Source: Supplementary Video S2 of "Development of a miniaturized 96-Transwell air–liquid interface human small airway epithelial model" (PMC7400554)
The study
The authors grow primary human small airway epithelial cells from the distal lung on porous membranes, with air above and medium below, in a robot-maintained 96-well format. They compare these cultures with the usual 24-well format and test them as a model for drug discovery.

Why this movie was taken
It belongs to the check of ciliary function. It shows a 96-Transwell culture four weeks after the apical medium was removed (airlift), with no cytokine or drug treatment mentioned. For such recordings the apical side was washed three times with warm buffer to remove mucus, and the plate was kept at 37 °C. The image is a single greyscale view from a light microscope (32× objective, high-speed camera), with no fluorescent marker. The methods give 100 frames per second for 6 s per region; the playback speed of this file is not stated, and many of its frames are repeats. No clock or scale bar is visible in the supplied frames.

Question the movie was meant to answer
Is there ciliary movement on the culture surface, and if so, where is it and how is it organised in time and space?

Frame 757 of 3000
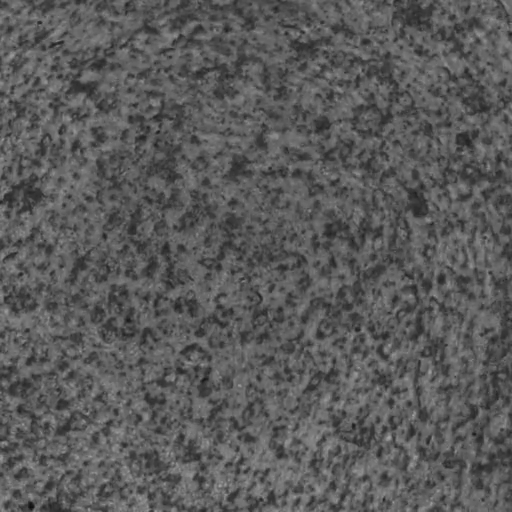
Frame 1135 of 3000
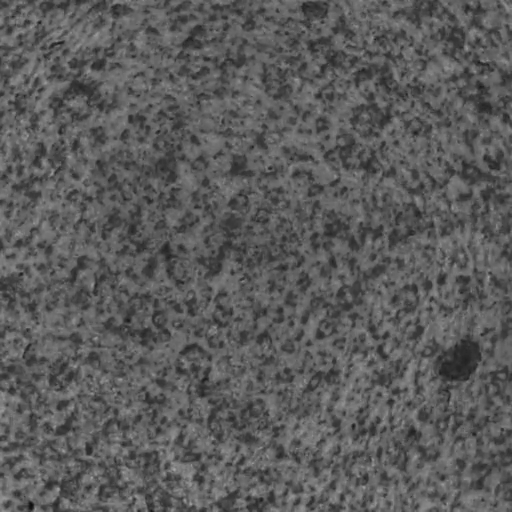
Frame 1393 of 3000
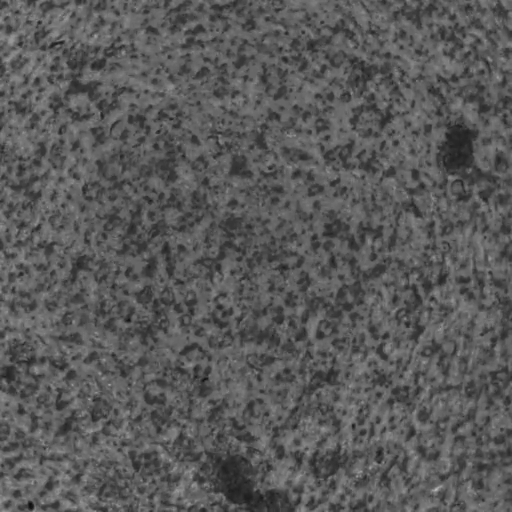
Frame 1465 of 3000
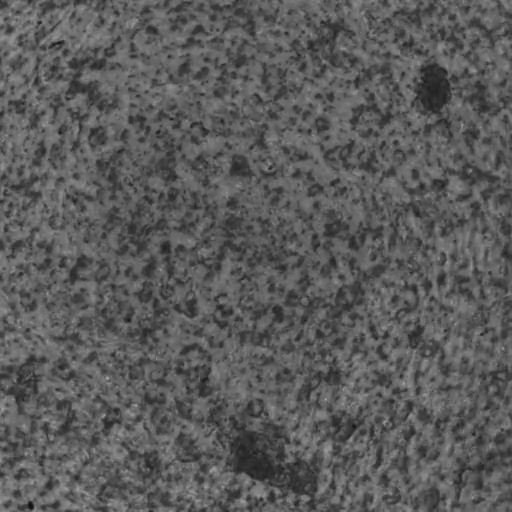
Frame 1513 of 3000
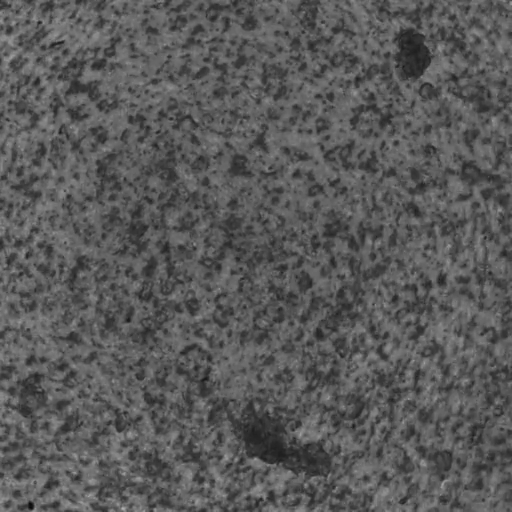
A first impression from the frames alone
Angular transport rises by about half or more, then falls back, at unchanged flicker rhythm. Seen, estimated by eye and scaled by distance from the centre: the compact clump near frame 640 sets a reference of 1. The dense mass near 1240 is about 1.3, the round body and the aggregate near 1900-2010 are about 1.6, and the later clump near 2520-2610 is about 1.2. At the peak, the inner aggregate and the outer round body agree despite very different size and radius, so the change is not one object's peculiarity. The late fall looks larger than the one-sixth easing I noted. The notes report a constant flicker rhythm, which acts as an internal clock and argues against a change in playback speed. Inference: stroke amplitude, mucus viscosity, the height of the moving layer, or release of a heavy load from the base could raise transport per beat.

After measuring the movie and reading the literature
Mucus stream sped up while cilia rhythm held
In one film of a small-airway culture, the mucus stream on one side of a rotating swirl sped up by about half and then partly slowed again, while the far side changed little and the flicker rhythm of the cilia stayed within about four percent; the cause was not tested.

The cause is untested: film height, viscosity, stroke amplitude and off-field flow cannot be measured here, and the event was seen once. What is seen is as follows.

Debris and mucus circulate counter-clockwise over a still epithelium. The first reader judged that material climbing the right flank turns faster midway, then slows, at constant flicker. Measurement confirms the speeds. A fixed far-right tile goes from 3.1 to 5.0 and back to about 4.1 px per decoded frame. Tracked bodies give about 10, 12-13, 16-17 and 13 mrad/frame at the reader's epochs. All 45 right-half tiles exceed 1.2x and all are slower again later; only 2 of 18 far-left tiles exceed 1.2x. With large bodies masked, 30 of 30 tiles between x=272 and 464 keep the rise. The method recovers imposed doubling and 1.5-fold zoom. The tiles overlap, so these counts describe one flow.

So it is a strengthened stream on one side, not a faster wheel, and not a playback change.

Twelve small patches on the right flicker at 0.364-0.371 cycles per frame with overlapping intervals throughout. Thirty-one on the left rise from 0.356 to 0.371 and fall again, a 4% shift that goes against strict constancy but is far smaller than the speed change. Distance moved per beat therefore rose on the right, if the patches represent its cilia. Their excess power did not rise at the peak, so larger strokes are not supported, though haze confounds this.

Faster mucus drifting in would make the top of the flank respond about 440 file frames after the bottom. None of five columns shows that; best lags are 0 to -150. I first read the top-first order at x=464 as a pull from downstream. The check narrows this: it is clear in one column, weak in a second and absent within one step in three. Near-simultaneous change along a connected layer is what remains. The aggregate passes at the peak, but the rise begins earlier. Load, thickness or off-field drive is my preferred family of causes, at about 60%.

The paper reports beat frequency only (text; Figures 1-3 and S3). The nearest opened paper describes steady rotating mucus (PMC5799192); variable, intermittent transport is known in pig trachea (PMC5596833). What is left is one measured one-sided, reversible excursion, a new case of a known kind. The other movie is a z-stack, so repetition is untestable.

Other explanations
1. Playback or camera-rate change: excluded (<2%). It would scale every region, but 16 of 18 far-left tiles stay below 1.2x. A single slip of brightness alternation near frame 1001, with a small step there in a check, is one step and cannot make a 1000-frame rise.
2. Faster beating: about 4%. The right line does not move; the left rises 4% and falls again, which speaks mildly for this rival but is an order of magnitude too small and on the side that did not speed up. The true frequency may be aliased, so the sign of that shift is unknown.
3. Larger stroke amplitude: about 8%. Right excess flicker power is 4.2, 5.5, 3.7, 2.9, 2.6, 3.2 (intervals overlap), no rise at the peak; haze confounds it.
4. Tracer height or focus: about 10%. Against: one smoothly shifting peak, agreement of small and large bodies and fine texture, steady static pattern. A slow change in film height stays possible.
5. Large aggregate as driver: about 10%. For: it is on the right flank at frames 1600-2000, the time of the peak. Against: rise starts earlier, and 30 of 30 masked tiles keep it.
6. Thinner mucus carried through: about 5%; lag has the wrong size in 5 of 5 columns. Dark cover on the right does fall from 0.20 to 0.02, but mostly before the speeding.
7. Fluid settling or off-field flow after the wash: not testable; included in the 60%.

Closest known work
Nearest: PMC5799192 (opened at search-word passages): rotating native-mucus domains over human bronchial cilia, often at constant angular velocity for more than 24 h. Same: label-free mucus rotation. Differs: steady there; here one-sided and changing within a recording.
PMC5596833 (opened, passages): pig-trachea mucus bundles move at varying speed and intermittently, attributed to goblet-cell mucin anchoring. Same: variable transport. Differs: tissue, bundles, no beat clock in the passages.
PMC13672628 (opened, passages): ALI transport; authors suspect the mucus structure changes with time, and spatial correlation at a place varies as thinner or thicker mucus passes. Differs: no measured speed excursion at fixed beat seen.
PMC4975472 (opened, passages): axisymmetric swirl model with imposed rotation.
PMC10827508, PMC10661087, PMC9060506: abstract openings only; slow transport despite vigorous beating, and anchored or elastic strands.
Left as new: one measured, one-sided, reversible speed excursion of a swirl against a near-constant flicker line. The general point, that mucus speed varies without beat frequency, is not new.

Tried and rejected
Downstream-first propagation as a general feature: rejected after a check (clear in 1 of 5 columns). Strictly constant rhythm: narrowed to about 2% on the right and 4% on the left. Whole-field spectrum and pixel peak map: dominated by moving mucus. Perpendicular wave-vector spectra showed a line near 36-37 per 100 frames, but the 4-20 band mean is not a beat measure, and power there rose on the right, which is not separable from moving mucus. Tiles near the swirl centre and slow left tiles approach the excluded zero peak and are less reliable; a check crashed at x=272 column-end analysis for the left (last columns x about 100 and 48 incomplete), and a check replaced it. Main-movie file could not be reopened at full frame count, so five-fold repeats were not verified directly.

